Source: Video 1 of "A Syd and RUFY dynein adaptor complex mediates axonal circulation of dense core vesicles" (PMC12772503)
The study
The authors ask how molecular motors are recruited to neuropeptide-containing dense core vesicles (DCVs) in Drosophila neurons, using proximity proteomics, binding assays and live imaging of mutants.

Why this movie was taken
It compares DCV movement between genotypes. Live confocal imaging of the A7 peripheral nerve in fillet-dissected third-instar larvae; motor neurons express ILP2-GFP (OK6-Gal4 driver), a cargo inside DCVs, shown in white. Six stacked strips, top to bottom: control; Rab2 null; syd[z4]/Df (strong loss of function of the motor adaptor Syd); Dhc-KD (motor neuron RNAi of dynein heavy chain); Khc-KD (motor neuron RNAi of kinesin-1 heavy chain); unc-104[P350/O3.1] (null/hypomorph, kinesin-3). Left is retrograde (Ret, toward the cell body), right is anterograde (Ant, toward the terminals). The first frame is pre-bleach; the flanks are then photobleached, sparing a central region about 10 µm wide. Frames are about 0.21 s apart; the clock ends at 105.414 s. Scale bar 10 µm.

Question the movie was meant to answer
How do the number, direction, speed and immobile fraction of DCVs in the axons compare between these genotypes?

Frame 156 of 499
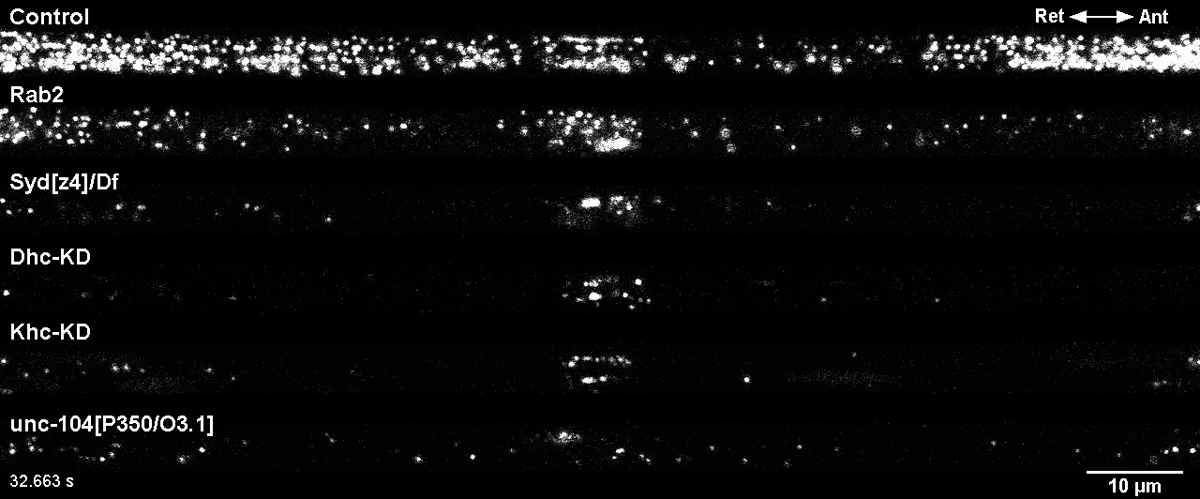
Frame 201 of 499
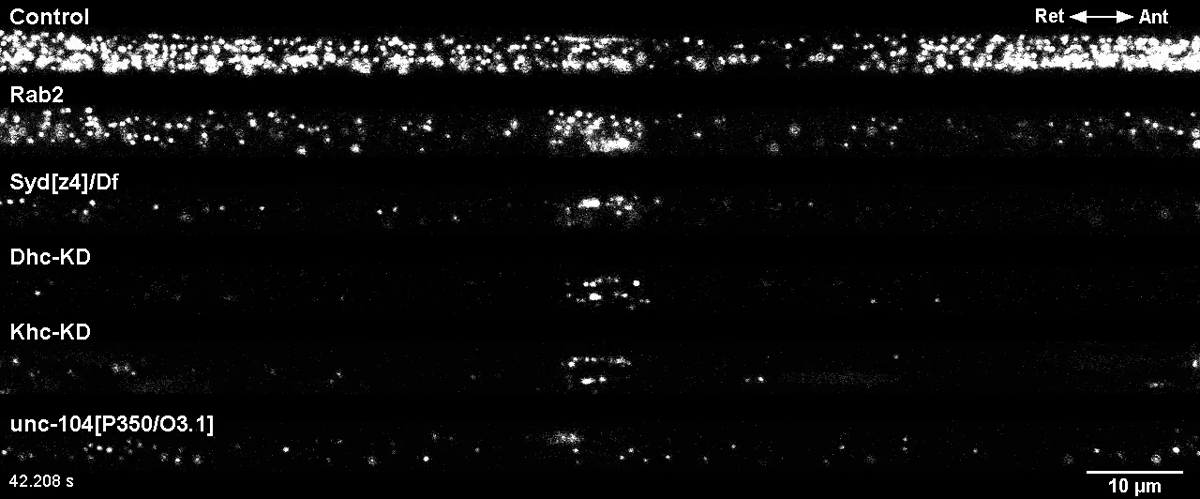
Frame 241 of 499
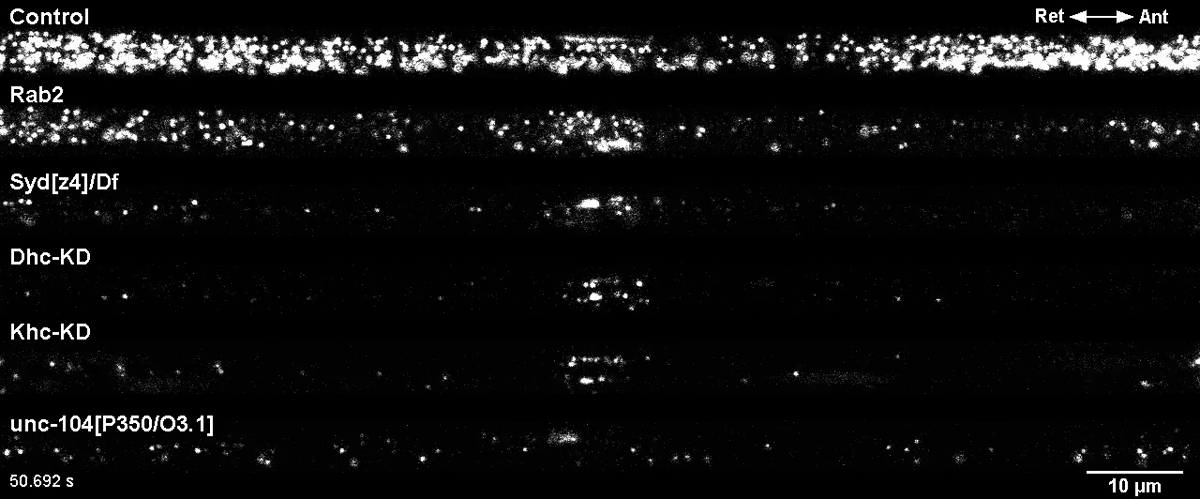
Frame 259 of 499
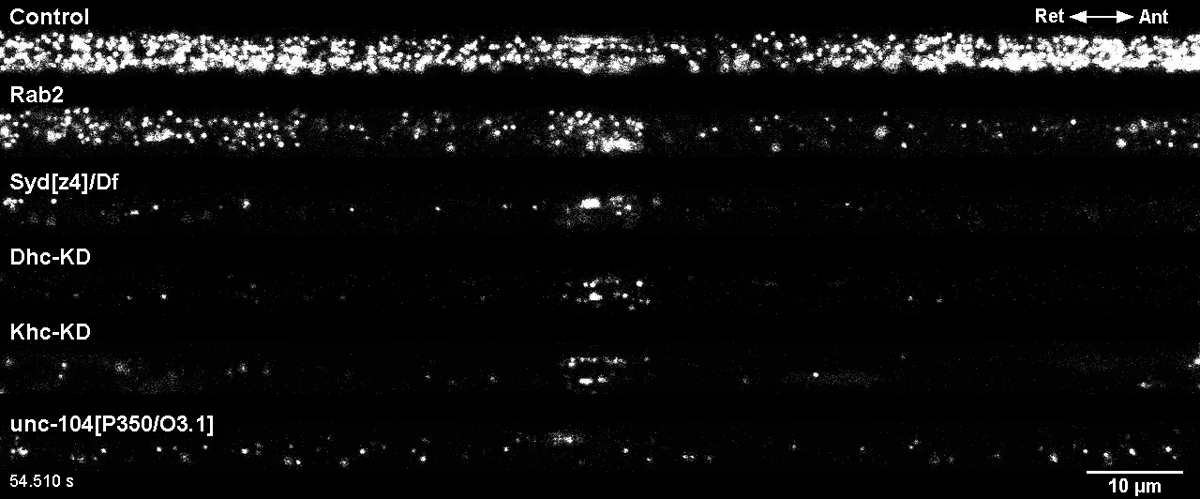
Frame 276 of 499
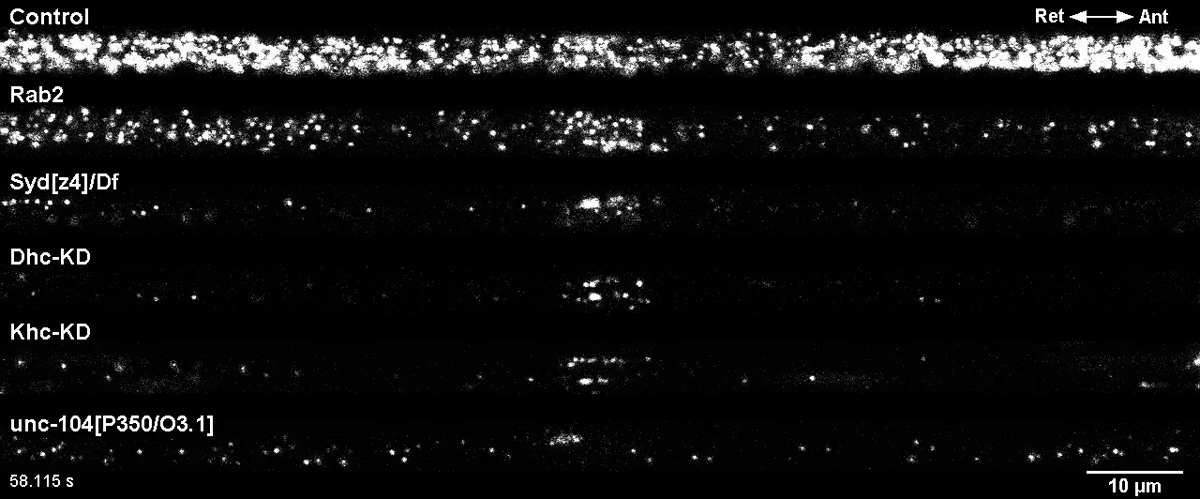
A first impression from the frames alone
A Dhc-KD vesicle creeps at nearly constant slow speed for about 20 s, then speeds up after reaching a parked vesicle. Seen: this vesicle first advances at roughly 0.7-1 µm/s. From about frame 185 to 285 it creeps anterogradely at only about 0.3 µm/s, covering about 6 µm. Its signal merges with the parked DCV near frame 295. A vesicle then leaves on the far side at about 0.9 µm/s, slows to about 0.25 and speeds up again, while one stays at the original site. Known: a cargo alternating fast runs with stops gives stepwise motion unless the steps are too short to resolve. Inference: prolonged creep may be a distinct state, such as a loaded or weakly active kinesin team, drag from a tether, or a mix of kinesins. Either the newcomer passes and is freed from drag, or it takes the site and displaces the parked vesicle. The parked one holds position throughout, so nerve drift does not explain the creep.

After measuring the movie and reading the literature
A vesicle creeps slowly, then passes a parked one
In a fly nerve with reduced dynein, one cargo vesicle moved evenly at about a third of the usual speed for some 15 seconds and sped up as it slid past a parked vesicle, but a similar slow glide in the reduced-kinesin-1 strip passed its parked vesicle without speeding up, so the meeting is probably not the cause.

What cannot be settled comes first. This is one vesicle in one dynein-knockdown nerve. Nothing in the movie labels a motor, a microtubule or another organelle, so the cause of the creep is untested, and the control strip was too crowded to track.

The event itself is real, with corrections. The vesicle nearly stops (0.09 µm/s, frames 190-211), moves briefly at 0.56 µm/s, and then creeps at 0.32 µm/s from frame 222 to about 290, for 14-15 s. Its path departs from a straight line by 84 nm. Stops between runs at the usual 0.9 µm/s would show unless the runs were shorter than about 0.1 µm. A second set of simulations went against a stronger claim: runs of 0.2 µm at 0.45 µm/s would look equally smooth (P = 0.38). Fine stop-and-go motion therefore remains possible.

The meeting is a pass. The two spots differ in brightness and lateral position, and each keeps its own afterwards (montage). The speed-up begins while the centres are still 0.3-0.5 µm apart. Drift of about 0.2 µm cannot explain the creep.

Did the parked vesicle trigger the speed-up? Probably not. The track has 8 speed-ups above 0.3 µm/s, so a random frame has a 15% chance of lying within three frames of one. A Khc-KD vesicle supplies a counter-case: it glides at 0.335 µm/s just as evenly, slows to 0.19 before its parked vesicle, and goes on at 0.24 and then 0.16 µm/s. That is 0 of 1 repeats.

Nor is the creep particular to dynein loss. Smooth slow windows occur in 1 of 33 Dhc-KD and 1 of 37 Khc-KD track pieces, and in none of 52 Syd or 111 unc-104 pieces. These two are the smoothest of 168 slow windows, which speaks for something unusual, but two vesicles cannot define a state or a genotype effect.

I hold ordinary variation in motor engagement most likely (about 65%). The source paper, in the passages and figures read, reports averages and does not describe the event; Dhc-KD mean anterograde speed is normal. The nearest paper I opened, on C. elegans dense core vesicles, already separates slow and fast segments, and overtaking in axons is described in mouse. What remains is one example of a long, even segment: a new case of a known kind, of low interest.

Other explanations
1. Fine run-and-pause motion (about 12%, raised). For: runs of 0.2 µm at 0.45 µm/s fit as well (P = 0.38). Against: runs at 0.9 µm/s of 0.1 µm or more are excluded or nearly so.
2. Distinct low-speed motor state or kinesin mixture (about 10%). For: smoothness; two vesicles near 0.33 µm/s. Against: n = 2, no motor read-out.
3. Carriage on a slower unlabelled organelle or sliding microtubule (about 8%, inference). Evenness fits; untested.
4. Drag released at the parked vesicle (about 3%). For: speed-up begins 0.3-0.5 µm from its centre. Against: the Khc-KD glide passes without speeding up; 24% of slow windows in four strips are followed by a rise over 0.4 µm/s at any place; 15% chance coincidence in this track. The automatic crossing test gave two crossings, neither starting slow.
5. Exchange of vesicles (about 1%): rejected.
6. Drift or focus artefact (about 1%): rejected.

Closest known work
Nearest: PMC11423817 (passages opened): C. elegans DCV segment speeds; three anterograde peaks in wild type and new slow peaks in the kinesin-1 mutant. Same: DCVs have distinct slow and fast segments. Left as new: an example of a pause-poor 14-15 s segment at 0.32 µm/s in a fly Dhc-KD axon, followed by passing a parked DCV. That is one vesicle.
PMC9718525 (passages opened): NPY organelles in mouse axons change speed, overtake, pass and pause. Differs: no sustained creep described in the passages read.
PMC7710357 (passages opened): slow and fast Rab6 vesicle runs; intermediate speeds when kinesin-1 and kinesin-3 are both present. Differs: cultured cells, 1.2-1.7 µm/s.
PMC10645962 (passages opened): jams, collisions, hitchhiking. Differs: unlabelled cargo, not tracked in axons in the passages read.
PMC4893161 (not opened; search openings): slow dynein transport, a different cargo.

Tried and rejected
Wrong rows in checks mixed lanes; redone from a check. Exchange: rejected. Drift: rejected. Fast runs (0.9 µm/s) with pauses: rejected from about 0.1 µm run length; slower runs are not rejected, which narrows my first statement. Parked vesicle as a general trigger: went against it in the one other slow creeper checked; automatic search too sparse. My earlier "speed change about every 30 frames" was by eye; the fit gives 21 in 365 frames, about every 17. Control: early flank viewed, too crowded to track. Rab2 linking unreliable. Velocity histograms mix in tracker jitter and were not used.

